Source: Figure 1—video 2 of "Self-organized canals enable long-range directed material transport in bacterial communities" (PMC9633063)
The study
The authors grow Pseudomonas aeruginosa colonies on soft agar plates, image them from whole-plate to microscopic scale, and ask whether and how material is moved within bacterial communities over long distances.

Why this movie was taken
It is part of the basic description of colony development at the macroscopic scale. The strain is PA14 flgK::Tn5, which lacks flagellar motility but keeps type IV pili (called "piliated"). About 1 µl of overnight culture was spotted at the centre of an M9DCAA agar plate (standard 0.5% agar). For this type of colony, the plate was dried for longer than usual to reduce surface water. It was incubated at 30°C in humid air. Images come from a digital SLR camera in an incubator lined with black cloth, lit by an LED strip low on the side walls; the methods give one photograph every 5 min. No fluorescent marker is described for this movie; the paper does not explain the blue tint. Single panel. Clock in hh:mm from inoculation, 00:00 to 22:00. Scale bar 1 cm.

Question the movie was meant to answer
How do the outline and the internal appearance of the colony change over time after inoculation?

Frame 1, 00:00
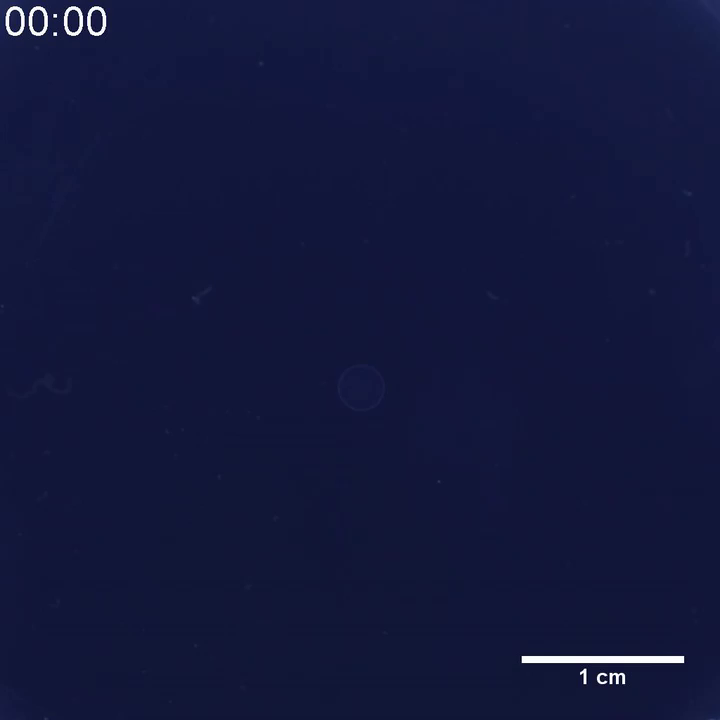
A founding population of *Pseudomonas aeruginosa* PA14 sits on the surface of soft, nutrient agar, about to grow into a colony. Without FlgK, which joins the flagellar hook to its filament, these cells cannot swim or swarm by flagella. They keep type IV pili, which in other work extend, attach and retract to drag cells over moist surfaces (twitching). *P. aeruginosa* also secretes rhamnolipid surfactants, which lower surface tension, and its cells and secreted solutes can draw water out of the gel, so a colony may also spread as a thin wet film. Extra drying leaves less free surface water for that. The movie asks how growth, pilus motility and fluid together shape the colony's edge, and whether its interior stays uniform or becomes organised enough to move material over long distances.

At this point the cells have only been deposited. The inoculum covers a disc about 3 mm across that scatters barely more light than bare agar, so biomass is still very thin. Its slightly brighter rim probably marks cells carried to the drop's edge as it dried or soaked in, a coffee-ring effect, although a meniscus or a dent in the agar could look similar. No outward spread is visible yet.

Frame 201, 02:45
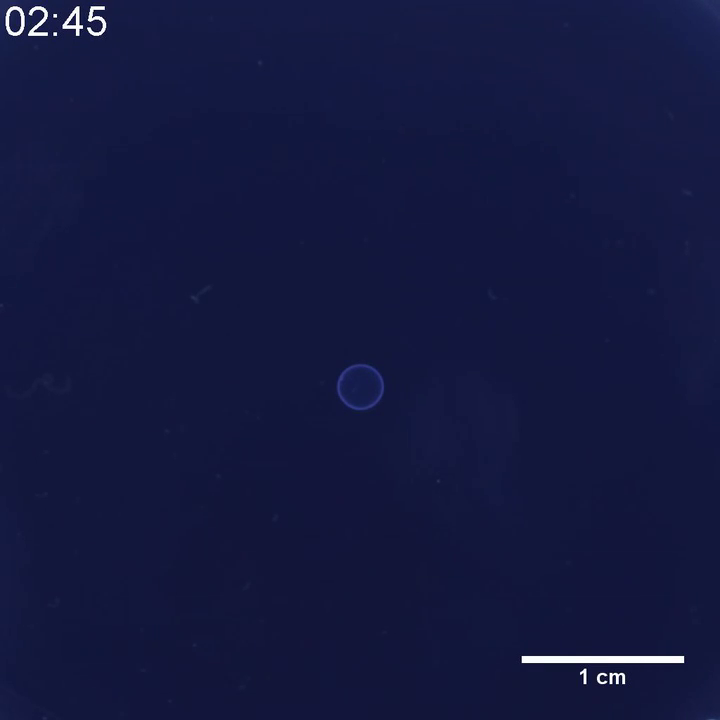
The founding cells are now multiplying where they were deposited, and the population thickens without spreading. The rim's scattering climbs from the first hour onward, roughly doubling every hour, and is about five times its early level by 02:45. No long lag is apparent, and steady exponential growth would produce this, although scattering is only a rough proxy for cell number. The sustained rise favours the coffee-ring reading, since a dent or meniscus alone should not keep brightening. The interior stays four to five times dimmer than the rim but rises by a similar factor. The rim therefore probably leads only because more cells were left there, not because rim cells divide faster.

The disc stays just under 3 mm wide, so neither twitching nor a wet film has visibly advanced the edge. Cells are probably still too few to push outward or to have made enough surfactant: in other work, with nutrients plentiful, activity of the rhamnolipid operon *rhlAB* rises with cell density [PMC4477906]. Limited surface water on the dried agar may also hold them.

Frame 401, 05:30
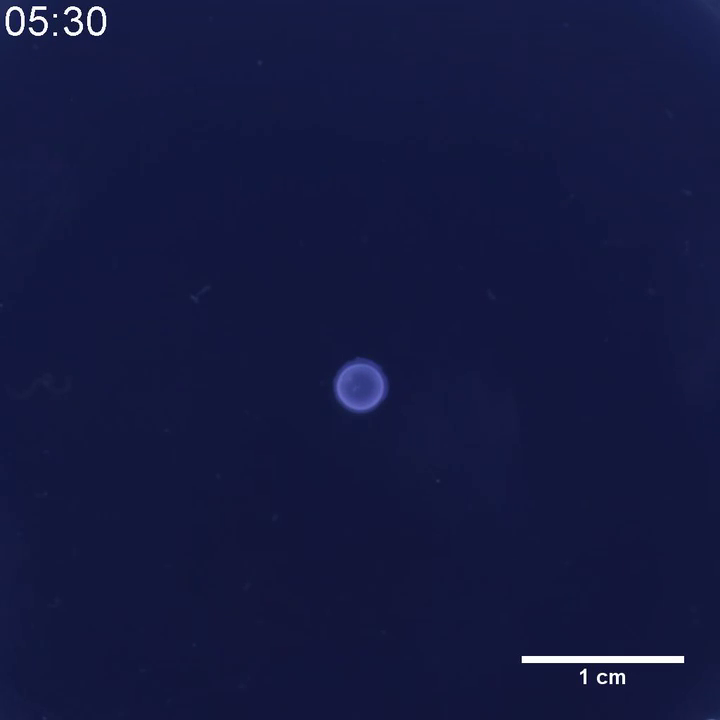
The population has filled in its founding disc and is now starting to spread. From about 03:15 to 04:35 the interior scatters steadily more light while the edge stays put, so cells are still dividing in place and thickening the layer. The rim stays densest, but its lead over the centre shrinks, as expected if the thinner interior is catching up by growth.

By 05:05 a faint fringe reaches past the old rim, and by 05:30 it extends roughly 0.2–0.4 mm, unevenly around the circumference. Its dimness suggests a thin cell layer or wet film, while the dense rim still marks the original boundary. The advance, a few hundred micrometres within about an hour, seems fast for growth pressure alone. Crowded cells have probably gathered enough fluid, and perhaps surfactant, to wet the dried agar, with pili helping pull cells outward. The uneven front could reflect local wetting or small groups of twitching cells; this scale cannot separate them.

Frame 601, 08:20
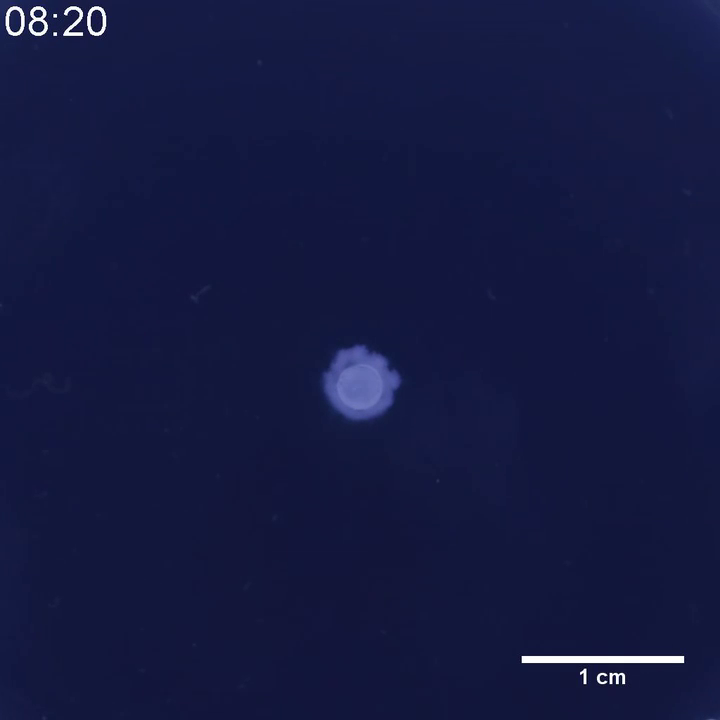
The colony is spreading in lobes, while division evens out the founding disc. Between 05:30 and 06:30 the fringe breaks into small protrusions, the longest reaching about 1 mm beyond the old rim. Those leading tips then nearly stall, while lagging sectors creep outward and gaps between lobes fill, with a clearer widening from 07:50 to 08:20. By then the colony is about 4.7 mm across.

This start-and-stall pattern suggests local wetting: a film probably advances where fluid or surfactant is sufficient, then pins on the dried agar until cells supply more. Twitching groups could also lead, and the steadily denser fringe shows cells accumulating behind the front by growth, outward movement or both.

The interior has caught up with the rim, now only a thin line. By 08:20, darker patches separate part of the old rim from the lobes, perhaps where cells or fluid have moved outward and thinned the layer. That is too little to call organised transport.

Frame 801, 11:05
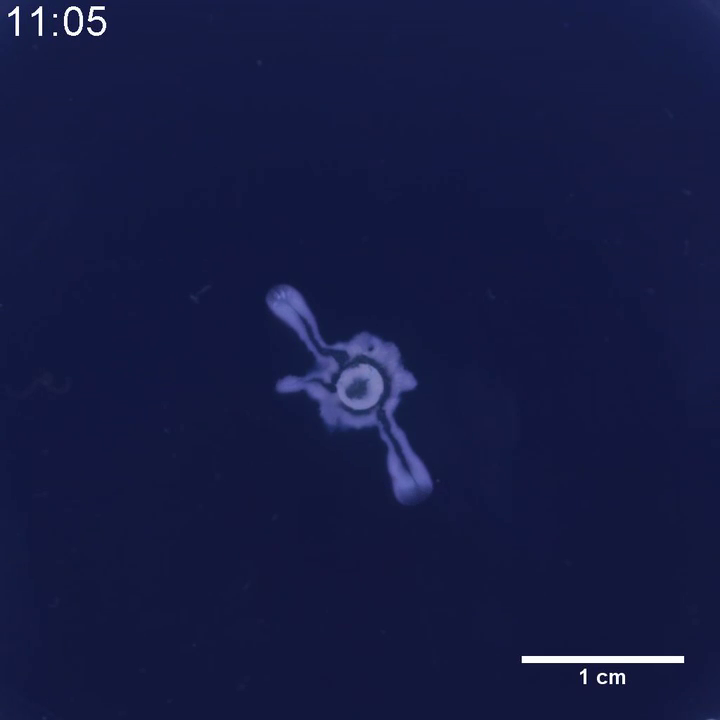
The colony now sends out two opposed branches, and its interior is organising into cell-poor lanes. The dark patches of 08:20 grow along the old rim and, from about 09:00, join into a curved moat. By 09:40 it continues down the middle of each branch as a lane flanked by denser cells, so the earlier patches were probably the start of this pattern. The lanes fade within the rounded tips, where cells fan out.

Tips advance fastest from 09:10 to 09:40, at roughly 4 mm/h, then slow to about 1.5 mm/h after 10:10 as their ends widen, reaching 8 mm from the centre. Growth cannot explain this, and twitching alone probably cannot; surfactant-driven fluid flow is more likely. The lanes may be fluid-filled channels, with pili helping cells cohere as banks, but no flow is visible here.

A third, shorter branch follows from about 09:50. By 10:10 the founding disc's centre also darkens, perhaps through cell displacement, fluid pooling or lysis.

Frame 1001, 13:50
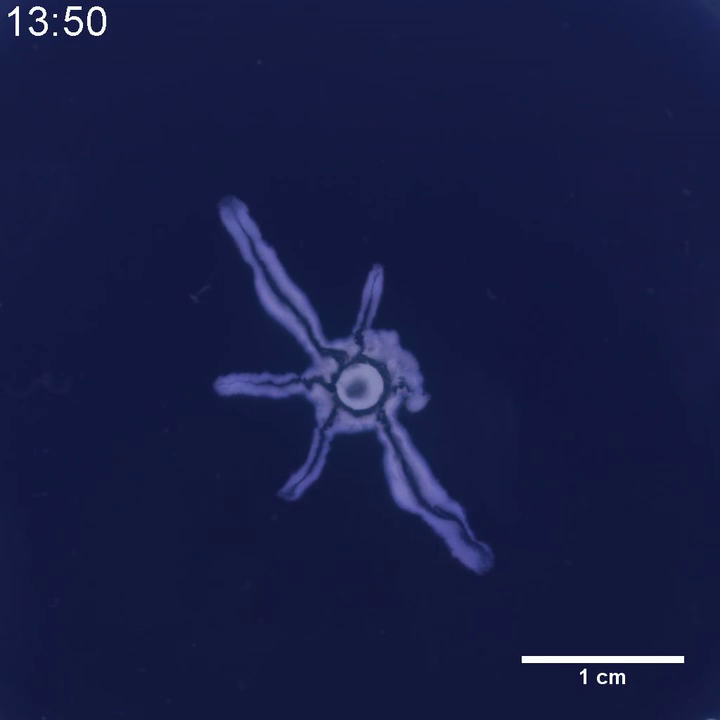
The colony is extending its lanes and adding new branches, each with a lane of its own. The two oldest branches push on at about 2.2 mm/h, to roughly 14 mm from the centre. Their former rounded tips stay behind as wide stretches while narrower tips advance beyond them. The banks therefore mostly hold their place, probably because packed cells cohere through pili and matrix, while new length is added at the tip.

One branch buds by 11:50 and another soon after 12:00. The second gains about 2 mm between 12:00 and 12:30, then slows to about 1 mm/h after 13:00, as if a pinned film suddenly released. From about 13:20 the remaining ragged sector pushes out a short hooked lobe while a dark gap opens behind it. The lanes connect with the moat, now nearly a closed ring, making a network from the dense centre almost to each tip. Surface-tension gradients from surfactant probably drive fluid along it, though no flow is resolved.

The founding disc's dark centre shrinks and much of the disc brightens, so wholesale lysis now looks less likely.

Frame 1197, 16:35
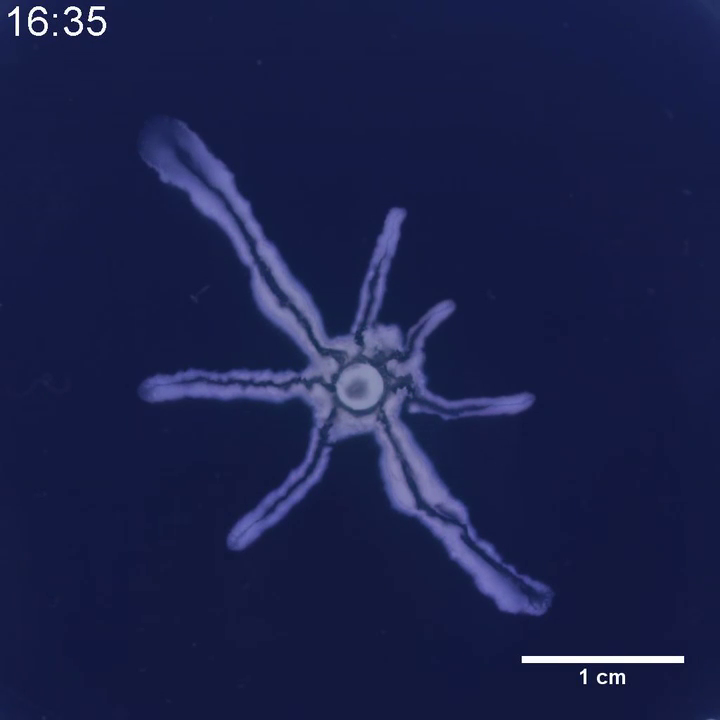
The colony is turning its last irregular sector into branches, and it now has seven, each with a lane leading back to the inner network. The ragged lobe beside the founding disc releases one branch by 14:20 and another by 15:15. They head into the widest unoccupied sector and stay apart from their neighbours, perhaps because nutrient depletion or surfactant around each branch discourages merging.

The two oldest branches no longer match. One keeps about 2.4 mm/h, reaching 21 mm from the centre; the other slows from about 2 to below 1 mm/h near 18 mm, its tip fraying into cell-poor patches. Distance alone therefore does not limit advance; local wetting or supply probably does. The faster tip fans into a dim sheet, suggesting fluid and surfactant spread faster than cells fill in.

Older lanes keep their courses, supporting stable, cohesive banks. The moat narrows in places, so cells probably encroach there by growth or movement. Flow along the lanes remains an inference.

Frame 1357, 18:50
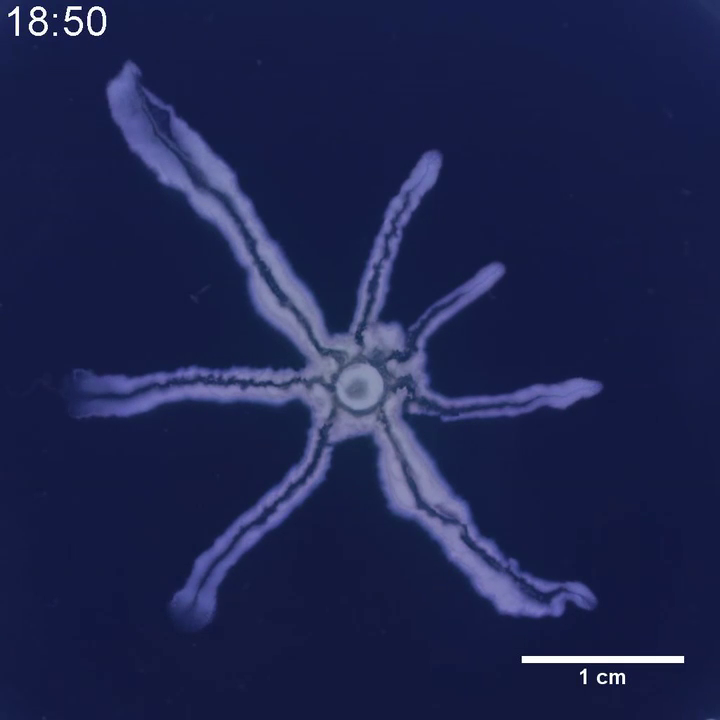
The colony now puts its growth into length: all seven branches advance, none merge, and no new one forms. The longest, the previous leader, speeds up to nearly 3 mm/h until about 17:30, then almost stops near 24.5 mm from the centre between 18:10 and 18:30. A small narrow tip then pushes from the blunt front, reaching nearly 25 mm by 18:50. Behind it, the dim fan becomes denser with cells, supporting the idea that a thin wet sheet spreads first and cells fill it later. Filling is uneven, leaving a cell-poor pocket beside a hair-thin lane.

The opposite branch recovers in the same way: from about 17:15 one corner of its frayed end closes up, by 17:50 it protrudes as a narrow tip, and after 18:10 it advances at about 1.5 mm/h with the lane bending into it. Stalled fronts can thus break out at one point, as expected of a pinned film.

Two younger branches extend at 2–2.4 mm/h and end in diffuse fans, so fanning probably accompanies fast fluid-led advance. Older lanes stay open but grow ragged, and near the centre they and the moat lose contrast with their banks, perhaps as cells encroach. Continuous lanes would suit long-distance transport, though flow remains unseen.

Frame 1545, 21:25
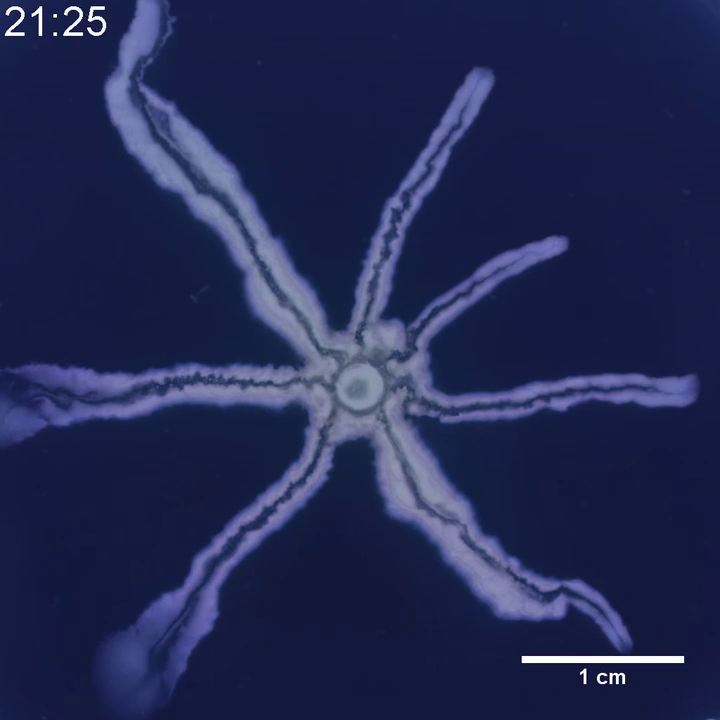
All seven branches keep lengthening without merging, and their lanes mature behind the tips. Three younger branches advance at about 2.3–2.6 mm/h, and the shortest at about 1.6 mm/h. The longest recovers to almost 2 mm/h through its narrower tip, which turns out of its old broad end; it and the fanned neighbour on its other side outgrow the view. The previously frayed branch likewise adds about 3 mm through its narrow breakout, leaving its blunt old end in place. Advance from one point again fits a wet front that pins and then releases. Branch sides thicken at only about 0.1 mm/h, roughly twenty times slower than the tips move, so tip advance is not simply the colony's ordinary sideways spread.

Within the longest branch, the hair-thin lane has widened while the cell-poor pocket beside it has partly refilled. Cells thus accumulate in one place and are excluded from another nearby, which suits fluid flow keeping a lane clear, though cohesion pulling banks apart is possible. In the younger branches, stretches that began as fine lines widen to 0.6–0.9 mm, so banks probably erode or retract there. Near the centre the trend is opposite: older lanes keep their width but fade toward the brightness of their banks, and the moat keeps filling. Lanes therefore seem to open near the tips and fill slowly behind. Flow itself remains unseen.

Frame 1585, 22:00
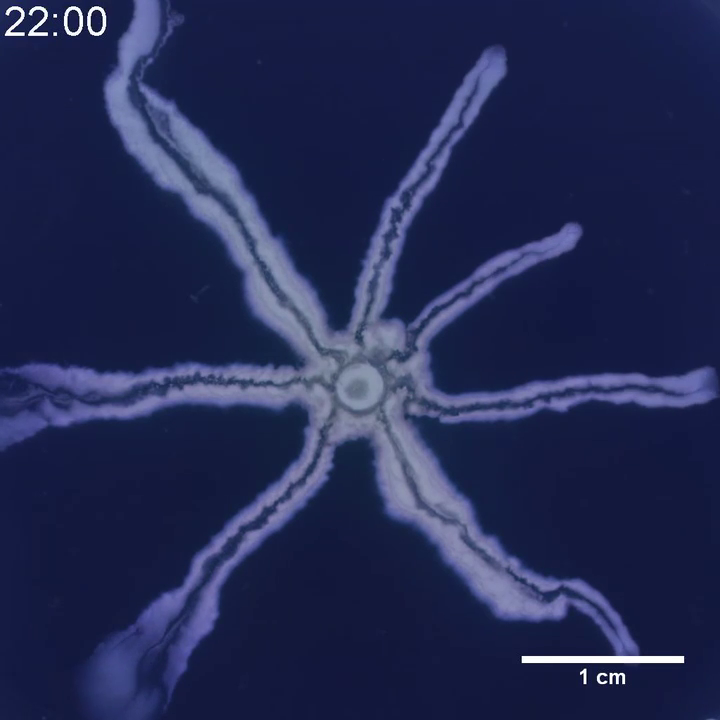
The colony ends the movie still extending by its tips, while the older network keeps its layout. The branch between the longest and the shortest advances at about 2.4 mm/h; the shortest and its neighbour on the far side make about 2 mm/h, and the breakout branch continues at little more than 1 mm/h. The shortest branch's tip turns slightly after about 21:40 and ends in a small rounded swelling, so the front probably follows local wetting rather than a fixed heading. The most fanned branch spreads its dim sheet sideways by about 1 mm, while a cell-poor gap enlarges inside the fan, in line with its lane. In the neighbouring fanned branch, part of the once-covered sheet also clears of cells, leaving thin strands across the opening. Lanes can thus open within an already populated film, so cells must be removed or displaced there, which suits flow but does not show it.

Older lanes and the moat barely shift in 35 minutes, so bank remodelling is slower than tip advance, but the moat is now only a faint ring. From a uniform disc, the colony has become seven separate branches with lanes leading back toward the centre: a layout suited to long-distance transport, though this scale never shows material moving.

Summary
A *P. aeruginosa* colony without flagella turns a dense, sedentary population into long branches, each with a cell-poor lane down its middle. Until about 05:00 the cells divide within the founding disc, whose rim starts denser and whose interior later catches up. A thin fringe escapes by 05:30 and advances in lobes. From about 09:00, dark patches beside the old rim join into a moat, and lanes appear along two opposed branches. New branches follow, reaching seven by 16:35, each with a lane leading back toward the moat. Tips advance at up to about 4 mm/h, mostly 1–3 mm/h, stalling and restarting. Behind them, young lanes widen, while from about 14:00 the moat, and later the innermost lanes, slowly fill or fade. By 22:00 the branches remain separate and some have left the view.

Growth alone is too slow for this: branch sides thicken at only about 0.1 mm/h. A surfactant-driven wet film, with packed cells cohering as banks through pili and matrix, is the likely mechanism. In other work, PA14 lacking *flgK* overproduces the Pel polysaccharide [PMC12288467], which might add to cohesion here. Surfactant, pilus activity and fluid flow were not measured in this movie.

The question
The movie answers clearly how outline and interior appearance change at this scale. The outline goes from a disc (00:00) through a disc with an uneven fringe (05:30) to a five-branched star with one ragged sector (13:50), then seven lengthening, unmerged branches (18:50, 22:00). The interior goes from thin with a denser rim, to nearly even, to divided by a moat and lanes (from about 09:00, well developed at 13:50). The lanes lengthen with the branches, but the moat is only a faint ring by 22:00, and lanes near the centre lose contrast with their banks. The disc's dark centre (from about 10:00) also largely refills.

It answers only partly what the lanes are: they look cell-poor, but depth and contents are unseen. It does not show transport or test pili, having no tracer and no comparison strain. Close-up movies from the same study do show rapid motion confined to such lanes, and a canal that retracts when surfactant is placed ahead of its branch. That supports fluid channels driven by surface tension, but the evidence is not in this movie.

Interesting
1. The moat forms beside the founding disc's rim, which stays recognisable to 22:00, then fades from about 14:00. The inoculum edge may template the first channel, through a step in cell density or in the agar surface, and cells may later fill it. Position and fading: confident; causes: tentative. Test: spot square or rimless inocula, measure surface height, and image the moat closely as it fades.

2. In the longest branch, a hair-thin lane at 18:50 has widened by 22:00, while the cell-poor pocket beside it has about half refilled. Lanes may compete, with flow keeping one open. Change: confident; flow: moderate, since bank retraction would look similar. Test: track beads or labelled cells, then block one lane.

3. Two stalled fronts resume through narrow tips: a frayed, slowed branch (about 17:15–17:50) and the longest branch (about 18:20–18:50). Each leaves its blunt end behind. A pinned wet front may release at one point, or motile cells may break through. Events: confident; mechanism: moderate. Test: add surfactant locally at stalled tips, vary drying, and compare *rhlA* and *pilA* mutants.

